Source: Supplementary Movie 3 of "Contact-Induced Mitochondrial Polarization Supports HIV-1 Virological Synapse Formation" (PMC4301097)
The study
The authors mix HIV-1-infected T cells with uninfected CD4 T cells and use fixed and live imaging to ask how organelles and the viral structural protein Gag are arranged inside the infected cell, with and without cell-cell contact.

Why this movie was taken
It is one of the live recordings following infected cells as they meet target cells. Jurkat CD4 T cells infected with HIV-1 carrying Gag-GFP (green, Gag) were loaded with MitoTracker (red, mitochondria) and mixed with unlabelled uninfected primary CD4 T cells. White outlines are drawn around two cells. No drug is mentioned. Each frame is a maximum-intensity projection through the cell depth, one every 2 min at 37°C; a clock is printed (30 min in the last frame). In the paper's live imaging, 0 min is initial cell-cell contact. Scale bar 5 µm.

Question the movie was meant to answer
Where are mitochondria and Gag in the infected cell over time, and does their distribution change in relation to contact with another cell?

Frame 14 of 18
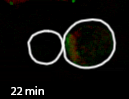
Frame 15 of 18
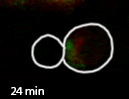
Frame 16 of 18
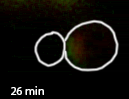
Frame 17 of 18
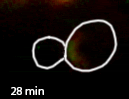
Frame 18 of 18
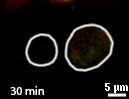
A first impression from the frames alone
Gag polarity reverses within 2 min of detachment, implying a mobile pool rather than assembled virus. At 28 min almost all visible Gag is in a patch about 5 µm long behind the junction. At 30 min the patch is gone, and weak Gag lies near the cell centre, along the lower edge and on the far flank. From other work, Gag in assembled budding lattices at the membrane is nearly immobile, so it should stay at the old contact or leave with the target. Loss from the pole with no visible deposit on either cell suggests that most of the pool was cytosolic, vesicular or loosely membrane-bound, held there by continuing contact. Mitochondria spread in the same interval, so one retaining cue could act on both. Rotation toward the objective or a change of focus could also produce this in projection.

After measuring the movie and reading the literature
HIV Gag spreads out again after cells separate
When an HIV-infected T cell lets go of its partner, the viral Gag protein gathered at the contact no longer sits on that side by the next frame, as the authors already reported, but this movie cannot tell whether that Gag was loose or already built into virus.

An infected T cell gathers its mitochondria and the viral protein Gag on the side touching an uninfected cell. The finding says this Gag collapses within one 2-min frame of the cells parting, and infers it was mobile rather than built into virus.

That inference could not be tested. It needs bleaching recovery at the pole, a membrane label, 3D stacks or an assembly-defective Gag; the movie offers one projection after one separation.

The collapse itself is seen. At 28 min 95% of visible Gag lies in the third nearest the target; at 30 min the thirds hold 29, 42 and 29%, like an even disc. Giving each frame the same black level leaves the result: 98% to 33%. The target shows no Gag at 30 min. Of four other movies opened, two contain a separation. Movie 4 repeats the loss strongly (polarity 0.31 to -0.07), Movie 5 weakly (0.19 to -0.03, from a cell hardly polarised). Movie 2 shows no clear separation; Movie 6, with brief contacts, never polarises.

It is not new. The paper says mitochondria and Gag 'rapidly depolarized' after disengagement, citing this movie, prints these two frames with line scans in Fig 1D, and shows Movie 4's case in Fig 2A.

The mechanism is open. For loose Gag: a thick zone overlapping mitochondria, spreading with them. Against: Gag sits nearest the contact edge, its overlap with mitochondria is low at 24 and 30 min, bleed-through is not excluded, and published bleaching found synaptic Gag largely immobile. Whole Gag patches can also travel over the T-cell surface, so dispersal does not separate loose from assembled Gag.

Two further rivals survive. Rotation of an intact cap: in the main movie the Gag at 30 min is wider than the cap along one axis only, and in Movie 4 it is narrower than the cap, so that test does not exclude rotation. Cell damage: Fig 1D DIC, hidden behind drawn outlines in the movie, shows a smooth cell at 4 min, ragged at 28 min and apparently fragmented at 30 min, with a possible gap from the target already at 28 min. Focus varies, so this may be partly optical, and Movie 4's cell looks intact.

I conclude: observation confirmed in this cell, seen in 3 of 3 separations (one weak), and already reported. The mobile-pool reading is untested (0.3). What remains useful is a caution that this example cell may not be healthy and that a Gag-bright contact need not measure assembly.

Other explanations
(1) Infected cell deteriorating or violently reshaping: about 35% as contributor in this one cell. For: Fig 1D DIC is smooth to 4 min, ragged and vesiculated at 28 min, granular and apparently fragmented with adjacent bodies at 30 min; outline shrinks 19% in the last step. Against: DIC focus varies (target grainy at 28 min, sharp at 30 min); both dyes are retained; Movie 4 depolarises while its cell looks intact in Fig 2A DIC.
(2) Rotation of an intact cap towards or away from the objective: about 25%, raised after re-testing. For: with matched black level the cap's cross-axis spread at 28 min (8.3 px; 6.9 px for the brightest 26%) nearly equals the spread in the same direction at 30 min (8.2; 7.5 px); in Movie 4 the spread after separation (3.2 and 4.0 px) is narrower than the cap (5.1 px), so rotation is not excluded there at all, and the signal is still an off-centre band at 26 min, off-centre away from the old target at 30 min. Against: in the main movie the spread along the old axis (9.9; 9.2 px) exceeds the cap width by 19-33%, and a turn would have to accompany each of 3 separations.
(3) Display clipping as sole cause: about 3%; refuted by the matched test. It still sharpens the contrast and hides any diffuse pool.
(4) Gag carried off by the target as main cause: about 7%. Target is dark at 30 min, donor signal did not fall; sub-threshold virus is possible.
(5) Sideways movement of assembled membrane patches: about 25%. Known in T cells; no patches resolved here.
(6) Separation before 28 min: about 20%. Fig 1D DIC seems to show a gap at 28 min though the drawn outlines touch; defocus may explain it. If true, polarity outlasted contact.
These overlap and do not sum to 100%.

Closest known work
PMC4301097 (source, opened): nearest; same cell and frames, states and plots rapid Gag depolarisation after disengagement. Left over as new: only the unassembled-pool inference, which is untested.
PMC8781834 (opened, passages): Gag at established Jurkat synapses did not recover after bleaching, 'largely immobile'; no separation studied in the passages read; points against a freely exchanging pool in mature buttons.
PMC2965768 (opened, passages): Gag patches move sideways to the uropod as cold-depolarised T cells repolarise; multimerised Gag can redistribute with polarity; not target separation.
PMC3185721 (opened, passages): review; patches move into synapses, membrane and cytosolic Gag both feed patches; nothing on dispersal after separation in the passages read.
PMC6334456 (opened, passages): Env and Gag recruitment; short Env accumulations end with detachment; nothing on Gag dispersal in the passages read.
PMC2709449 and PMC3848349 (search openings only): assembly directed to contacts in MLV; meeting abstract on the same theme as the source.

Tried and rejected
Clipping as the cause: rejected by matched black level. Rotation: my first test (cap 0.35 R against 0.52 and 0.45 R) looked like evidence against it; the matched test in pixels weakened that for the main movie and reversed it for Movie 4, so rotation stays open. Gag transfer or bleaching: donor display sum did not fall, target dark. Mass balance: abandoned, sums unsafe. Gag-mitochondria correlation as proof of cytosolic Gag: dropped, bleed-through not excluded and it is low at 24 and 30 min. Frames 3 and 4 give identical measurements (title card), so only one pre-contact time point exists.

